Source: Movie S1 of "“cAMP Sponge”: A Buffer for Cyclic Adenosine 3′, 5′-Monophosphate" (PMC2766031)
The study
The authors build a genetically encoded protein intended to bind cAMP inside cells ("cAMP sponge"), made from the cAMP-binding part of a protein kinase A regulatory subunit and tagged with red mCherry, and test it in cultured cells with FRET sensors.

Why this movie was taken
It looks at a sponge-expressing cell physically connected to a cell without the sponge. All cells are NCM460 human colonic epithelial cells stably expressing the cAMP sensor Epac H30. The field holds an isolated control cell (left) and a couplet (right): top cell control, bottom cell transiently transfected with sponge; labels appear in the first frame. Colour is the pseudo-coloured 480/535 nm FRET emission ratio, which rises with cAMP; no colour key is given, and mCherry is not shown. The cells are stimulated with prostaglandin E2 (PGE2); the moment of addition is not stated. One frame per 10 s, stated total 5.5 min (the file has 52 frames, which does not match exactly). No scale bar.

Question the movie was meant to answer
How does the cAMP sensor ratio change over time in each of the three cells during PGE2 stimulation, and how do the cells compare?

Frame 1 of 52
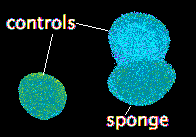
These human colonic epithelial cells use cAMP as a diffusible second messenger, and each carries Epac H30, a sensor whose FRET falls when cAMP binds, raising the 480/535 ratio. In epithelia generally, PGE2 acts through Gs-coupled EP2/EP4 receptors to activate adenylyl cyclase; phosphodiesterases then degrade the cAMP, so its free level reflects synthesis, breakdown, binding and any leakage to neighbours. The sponge adds binding sites taken from a PKA regulatory subunit, which should hold cAMP away from the sensor and from native effectors such as PKA and Epac.

The couplet tests whether this buffering stays within the sponge cell or also drains its control partner. cAMP is small enough to pass through gap junctions, but the broad contact seen here does not prove that the cells are coupled. The isolated control shows the response without a neighbour.

The cells are probably at rest, though a single frame cannot show it. They do not start identically: the isolated control differs from both couplet cells, and the sponge cell differs from its partner, with a fairly sharp step at their contact. The coupled control is not quite uniform either, shifting toward its partner's level along its free edge, which may be optical. Without a colour key, I can only guess that the isolated cell is highest and the coupled control lowest. Each cell is therefore best compared with its own baseline.

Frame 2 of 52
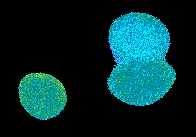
None of the three cells shows a cAMP response over these 10 s. All three shift up very slightly and by about the same amount. Separate cells, one of them with added cAMP-binding sites, are unlikely to change free cAMP in step like this, so a small shared flicker of the measurement is the likelier cause. Synthesis and breakdown of cAMP are probably still balanced, either because PGE2 has not yet arrived or because too little cAMP has accumulated to move Epac H30.

The step between the couplet cells also persists. If it were a true difference in free cAMP, open gap junctions would tend to level it unless synthesis or breakdown in each cell kept it up. It could instead be a fixed sensor offset, for example from mCherry in the sponge cell altering the measured emissions. A resting difference therefore says little about buffering or coupling, and the test remains how far each cell rises from its own baseline.

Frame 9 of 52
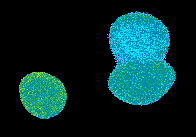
All three cells creep slightly the same way, and none shows a cAMP surge. Over about 70 s the coupled control moves furthest toward the sponge cell's level, and the isolated control and sponge cell shift a little less. If the guessed colour order is right, this is a small rise in ratio.

A slow rise in cAMP, as synthesis begins to outpace phosphodiesterase, would fit the direction. But much of the change comes as small steps shared by the separate cells, sponge or no sponge, which points to a common optical cause, such as lamp flicker or slow bleaching of the sensor's acceptor, more than to cAMP.

The ratio step at the couplet's contact persists, and no gradient spreads from it, so there is no sign yet of cAMP draining from the control into its sponge-expressing partner.

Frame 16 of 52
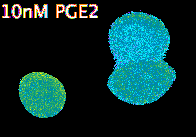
PGE2 at 10 nM is first marked one frame before the current one, at about 140 s, so the cells have had at most 10 to 20 s of agonist. Both controls are probably just starting to make cAMP. The coupled control steps toward the sponge cell's level by more than it wavered at rest, and the isolated control edges further from the sponge cell, which itself stays put. The changes are small, but a shared flicker would have moved the sponge cell too.

Such a short lag is plausible, since PGE2 needs only to reach the cells, activate Gs and cyclase, and raise cAMP enough to begin occupying Epac H30, a sensor of fairly low affinity; related Epac sensors bind cAMP with a dissociation constant near 10 µM (PMC4397040).

The label also shows that everything before it was baseline, so the slight creep by frame 9 was not a PGE2 response. The couplet's ratio step likewise predates stimulation, so it is a resting difference or sensor offset, not buffering of PGE2-evoked cAMP.

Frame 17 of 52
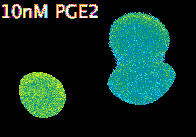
Both control cells now begin a clear cAMP response, within about 20 to 30 s of the PGE2 label, while the sponge cell stays near its baseline. In 10 s the coupled control shifts across nearly its whole body, well beyond its earlier wavering, and the isolated control moves the same way. This supports the guessed colour order, since PGE2 should raise the ratio. The abrupt, shared onset fits receptor-driven adenylyl cyclase outpacing phosphodiesterase better than slow drift.

The sponge cell's lag is what buffering predicts: its extra sites would bind the first cAMP made before Epac H30 can. Weaker PGE2 signalling in that one cell could look the same.

The couplet's step has almost vanished because the control rose to its partner's level, so matching ratios need not mean that cAMP has equalised through junctions. The coupled control is highest along its free edge and lower toward the contact, as drainage might produce, but a similar pattern preceded the response and the isolated cell also has a higher rim.

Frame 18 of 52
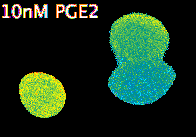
The two control cells keep accumulating cAMP, 30 to 40 s after the PGE2 label, while the sponge cell barely responds. The coupled control rises steeply again in 10 s, through its whole body and up to the contact, and the isolated control climbs just as fast. Cyclase is evidently still outrunning phosphodiesterase. The sponge cell as a whole shifts at most slightly above noise.

The couplet's order has now reversed: the control, lowest at rest, exceeds its partner. A fixed sensor offset cannot produce that, so the two cells truly differ in their responses, as buffering predicts, though weaker PGE2 signalling in the sponge cell remains possible.

A step reappears at the contact. Only the strip of the sponge cell beside the contact is raised, while its far side is still at rest. That could be cAMP entering through junctions and being bound near its entry, but blur or overlap with the higher neighbour would look the same. Any flow is too small to level the cells, and it does not visibly slow the partner's rise. The higher rim lies on the same side of both controls, so it may be channel misalignment rather than a cAMP gradient.

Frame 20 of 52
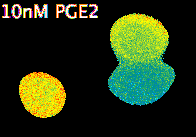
The control cells' cAMP is still climbing about 50 to 60 s after the PGE2 label, so synthesis continues to outrun phosphodiesterase. The isolated and coupled controls both rise in each 10 s step, by less in the second but with no plateau, which suggests that Epac H30 is not yet saturated.

The sponge cell now shows a slight rise across its body, about an eighth of its partner's. It probably makes some cAMP in response to PGE2, with the sponge's sites holding most of it away from the sensor. A weaker receptor response would also fit.

The couplet's step has widened because the control keeps rising right up to the contact, so its partner's buffer is not preventing its response. The sponge cell is a little higher near the contact, the opposite of its resting slope, which could mean cAMP leaking in through junctions. But this excess has appeared together with the step, as blur or overlap from the higher neighbour would produce, so coupling remains unproven.

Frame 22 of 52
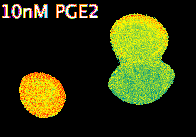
The sponge cell now mounts a clear cAMP response of its own, starting about 60 to 70 s after the PGE2 label and some 40 s behind the controls. Its ratio rises across the whole cell in both 10 s steps, and the second step is as steep as the fastest rise of either control. The isolated and coupled controls now climb only slowly, so the couplet's step narrows.

A delay followed by a steep rise is what a finite buffer predicts: as the sponge's sites fill, more of each new cAMP molecule stays free to bind Epac H30. The undiminished steepness makes a simply weak PGE2 response less likely, though a late one would look similar. The controls are probably slowing as phosphodiesterase catches up with cyclase or the sensor nears its ceiling.

The sponge cell's far edge rises almost as much as the rest, and its contact side leads by only a little, no more than overlap with the neighbour can explain. No front of cAMP therefore spreads from the contact. Since cAMP can spread through a cell within seconds, junctional entry is still not excluded.

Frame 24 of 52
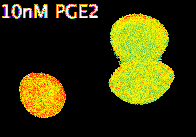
The sponge cell's free cAMP keeps climbing fast, about 90 to 100 s after the PGE2 label, and has caught up with its partner. Its whole body rises in both 10 s steps, reaching the coupled control's level and perhaps slightly passing it. This is what a finite buffer would do once most of its sites are filled: it delays the signal, then lets new cAMP reach Epac H30. A late PGE2 response is still possible.

The coupled control is now nearly flat and the isolated control creeps up only slightly, so their synthesis and breakdown are probably close to balance, or their sensors close to the ceiling.

The couplet's step has vanished because the sponge cell rose, with no matching fall in its partner and no front spreading from the contact. Its own synthesis is the simpler explanation, though junctional flow could contribute. Because the sponge cell started higher, equal ratios still mean a smaller rise from baseline than its partner's.

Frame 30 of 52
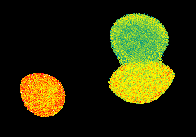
The coupled control now loses free cAMP while its sponge-expressing partner stays high. The control's ratio begins slipping about 20 s into this interval, with its centre lowest, and then drops as much in the last 10 s as in all the time before. The PGE2 label vanishes only in the current frame, about 150 s after it appeared, so the gentle fall began before the marked end of PGE2, whereas the steep step coincides with it. Early on, phosphodiesterase is probably overtaking cyclase, through PKA feedback on phosphodiesterase or receptor desensitisation; agonist washout then probably speeds the fall.

The sponge cell climbs for about 30 s more, holds, and slips only in the last step. At its peak it has risen as far above its own baseline as its partner did, so buffering has delayed its signal without visibly shrinking it. A delayed PGE2 response would also peak late. The isolated control rises slightly and holds, so early decline is not common to both controls.

Drainage into the partner is a poor explanation for the coupled control's decline, because for the latter half of this interval the sponge cell stands further above its baseline than the control does. The sharp step at their contact has the resting order again, but it is now much larger than at rest.

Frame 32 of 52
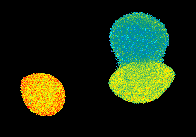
All three cells are now losing free cAMP in the 20 s after the PGE2 label disappeared, so breakdown by phosphodiesterase is outpacing synthesis in each. The shared fall fits agonist washout, which slows cyclase, although the coupled control's decline began earlier and has simply continued. That cell falls steeply across its whole body in both 10 s steps, while its sponge-expressing partner slips more gently and the isolated control eases down slightly.

Release of cAMP from filled sponge sites could slow the partner's decline. But the isolated control also falls slowly without any sponge, so slow decay alone is not evidence of buffering; near-saturation of its Epac H30 could hide a larger loss.

The contact step is widening. If it reflects free cAMP, junctional flow would now run into the control, making drainage an unlikely cause of its continuing fall. The sponge cell is somewhat lower in the middle near the contact, but blur or overlap with its neighbour could explain that.

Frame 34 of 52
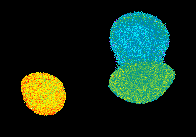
The sponge cell now loses free cAMP quickly, about 20 to 40 s after the PGE2 label disappeared. Its ratio drops across its whole body in both 10 s steps, at its fastest rate so far and several times faster than its partner, whose fall is already levelling. The isolated control eases down only slightly. Phosphodiesterase is probably clearing cAMP in all three cells as cyclase winds down.

The sponge cell's fall therefore started later than its partner's but is not persistently slow; it is now only somewhat gentler than the partner's own steepest fall. This weakens my earlier idea that cAMP released from filled sites prolongs the signal. PKA RIα subunits bind cAMP with dissociation constants of about 2 to 60 nM (PMC10552185), against micromolar for Epac sensors (PMC4397040), so the sponge could stay nearly full while Epac H30 empties, delaying the rise yet barely braking this part of the fall.

The contact step is narrowing as the sponge cell falls toward its partner. The sponge cell remains slightly lower mid-contact, but junctional loss is unnecessary to explain a drop that includes its far edge.

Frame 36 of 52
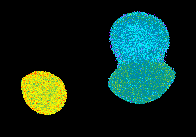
The couplet cells' free cAMP is now settling, while the isolated control loses its own faster, about 40 to 60 s after the PGE2 label disappeared. The sponge cell's ratio drops clearly in the first 10 s but only slightly in the next, and the coupled control slips a little, then barely changes. Such slowing is expected as phosphodiesterase runs short of cAMP and falling breakdown approaches basal synthesis. Release from the sponge's sites could also slow its cell's tail, but the control slows without any sponge.

The isolated control falls across its whole body in both steps, more than its earlier gentle easing. This supports the idea that near-saturated Epac H30 hid some of its early loss, although slower clearance in that cell would look similar.

The contact step has narrowed because the sponge cell fell further than its partner. The control does not rise, so there is no sign of appreciable junctional transfer into it.

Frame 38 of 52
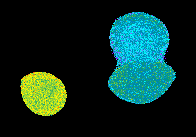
The isolated control is still clearing cAMP about 60 to 80 s after the PGE2 label disappeared, while the couplet has nearly finished. Its ratio falls across the body in both 10 s steps, so phosphodiesterase still outpaces cyclase there. The sponge cell slips at most slightly and the coupled control is essentially flat, as expected where breakdown has come close to matching basal synthesis.

The two controls, neither carrying sponge, therefore recover on very different schedules, and the sponge cell settles before one of them. Recovery time is thus a poor readout of buffering in this movie; the sponge cell's delayed onset remains the better evidence. Near-saturated Epac H30 or slower phosphodiesterase could explain the isolated cell's lag.

The small contact step persists in its resting order while both couplet cells hold steady. This fits a return of the original offset, rather than a cAMP difference being levelled through junctions.

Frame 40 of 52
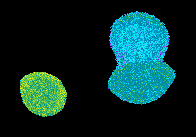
The isolated control is still clearing cAMP about 80 to 100 s after the PGE2 label disappeared, while both couplet cells hold nearly steady. Its ratio falls across the whole body in both 10 s steps, with the second step probably smaller, so phosphodiesterase still exceeds cyclase there but may be running short of substrate. The steady couplet argues against a field-wide optical drift causing this fall, and this cell has no visible neighbour to drain into, so breakdown within the cell is the likeliest cause, with export a lesser possibility.

The isolated cell's centre is now lower than its rim. cAMP generally spreads through a cell this size within seconds, so a lasting gradient is unlikely; cell thickness or background at the thin edge could produce the same pattern.

The sponge cell stays slightly above its partner without drifting toward it, which again fits the resting offset and shows no late release of sponge-held cAMP large enough for Epac H30 to detect.

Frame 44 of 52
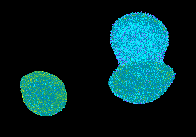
The isolated control continues to clear cAMP, about 100 to 140 s after the PGE2 label disappeared, while the couplet stays close to its settled level. The isolated cell's ratio falls across its whole body throughout these 40 s, but more slowly than before, and by only a small amount in the last 10 s. This bears out the slowing suggested at frame 40: phosphodiesterase still outpaces cyclase, but breakdown is dropping toward basal synthesis as its substrate runs low.

The isolated cell's ratio has now reached its own resting level and stands above the sponge cell's by about the same small margin as before stimulation, so its response is fully reversible. The coupled control drifts down at most slightly, and the sponge cell does much the same. Their contact step keeps its resting order and size without levelling, again favouring a fixed offset. Nothing here indicates further sponge release or junctional exchange large enough for Epac H30 to report.

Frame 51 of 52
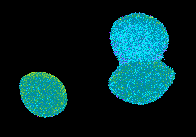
All three cells are now close to a post-stimulus steady state, about 140 to 210 s after the PGE2 label disappeared. The isolated control slips slightly further over the first 20 to 30 s, then holds. It settles a little below its starting ratio, by a few percent of its response and more than the couplet does. Phosphodiesterase left more active by PKA could cause such an undershoot, but slow sensor bleaching or drift in that cell could too. The coupled control and sponge cell only flicker around their settled levels, largely in step with the isolated cell.

The resting order has returned, with the isolated control highest, then the sponge cell, then its partner. The couplet's step has lasted well over a minute without levelling and matches its resting size, so it is more likely a fixed sensor offset than a free cAMP difference across open junctions.

Across the movie, the sponge cell differed mainly in its delayed onset. Its later rise was as steep and, from its own baseline, as large as that of its attached partner, which responded promptly. This fits a finite buffer confined largely to the expressing cell, but one couplet cannot exclude a later PGE2 response, and coupling was never shown.

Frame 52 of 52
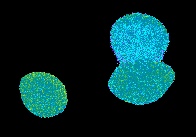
The three cells show no new cAMP response in the last 10 s, so synthesis and breakdown probably remain near balance. All three shift up very slightly and by similar amounts, as in the shared flicker of the baseline. This gives no sign of a renewed cyclase response or of a late release of sponge-held cAMP large enough for Epac H30 to detect. PKA-type sites could still hold bound cAMP that this sensor cannot see.

The couplet's contact step also persists in its resting order, again favouring a fixed offset.

The order of events stands: the controls rose together, the sponge cell followed late, and the coupled control recovered first. The absolute delays are less certain. If the movie really spans 5.5 min, each step is nearer 6.5 s, and the sponge cell's lag shrinks from about 40 s to about 26 s.

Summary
PGE2 raises cAMP in these epithelial cells, presumably through Gs-coupled receptors and adenylyl cyclase, and phosphodiesterase clears it. Epac H30 reports the cAMP that remains free; the sponge should compete for it. At 10 s per frame, all three cells stay near baseline until the label "10 nM PGE2" appears at about 140 s, each with its own resting ratio and a small flicker shared by all. Both controls probably begin to rise by 150 s and respond clearly by 160 s. The sponge cell rises slightly by 190 s, clearly by 200 s, matches its attached partner at 230 s and then exceeds it, peaking at about 280 s. The coupled control starts slipping at about 250 s, before the label disappears at 290 s, and falls steeply from then. The sponge cell and the isolated control follow; the couplet settles by about 350–370 s, and the isolated control nears rest at about 420–430 s, then settles slightly below its start by 450 s. The responses are otherwise reversible. If the movie lasts 5.5 min, these times shrink by about a third.

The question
The movie shows the time courses clearly. Both controls rise together (frames 16–18), while the sponge cell reaches half its rise about 40 s later (about 26 s on the shorter timescale). Once it starts, it climbs as steeply as either control at its fastest (frames 21–23). If the display scale is linear, its peak rise from baseline about equals its partner's and is about a tenth smaller than the isolated control's. So the sponge cell differs by delay, not by a smaller peak. The coupled control falls to half first, just after the label disappears; the sponge cell follows about 30 s and the isolated control about 75 s after the label goes. The partner's prompt rise, as steep as the isolated control's, suggests that buffering stayed within the sponge cell. One couplet, no colour key and unproven coupling leave the cause uncertain.

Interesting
First, the sponge cell shows a lag and then a steep, full-sized rise (frames 17–29), as if a finite buffer filled before free cAMP reached the sensor. I am confident of the timing, less of the cause, since late PGE2 signalling would look similar. Test: relate lag to mCherry level across many cells, with a sponge mutant that cannot bind cAMP as control; a weaker, longer PGE2 dose should lengthen the lag if sites must fill.

Second, the two controls recover very differently, and the coupled one declines while PGE2 is still labelled (frames 25–44). This could reflect differing phosphodiesterase activity or desensitisation, or sensor saturation in the isolated cell. Drainage into the partner is less likely, because the partner by then stands further above its own baseline. The difference is clear, its cause is not. Test: calibrate each cell with forskolin plus IBMX, then repeat with phosphodiesterase inhibitors.

Third, the contact keeps a step that reverses during the response (frames 18–30), suggesting weak junctional exchange. The sponge cell's contact side follows its partner slightly, both up and down, but in proportion to the step at all times, as blur or overlap would produce. Confidence is therefore low that any cAMP crosses, or that none does. Test: dye transfer, gap-junction blockers, and local cAMP uncaging in one cell.

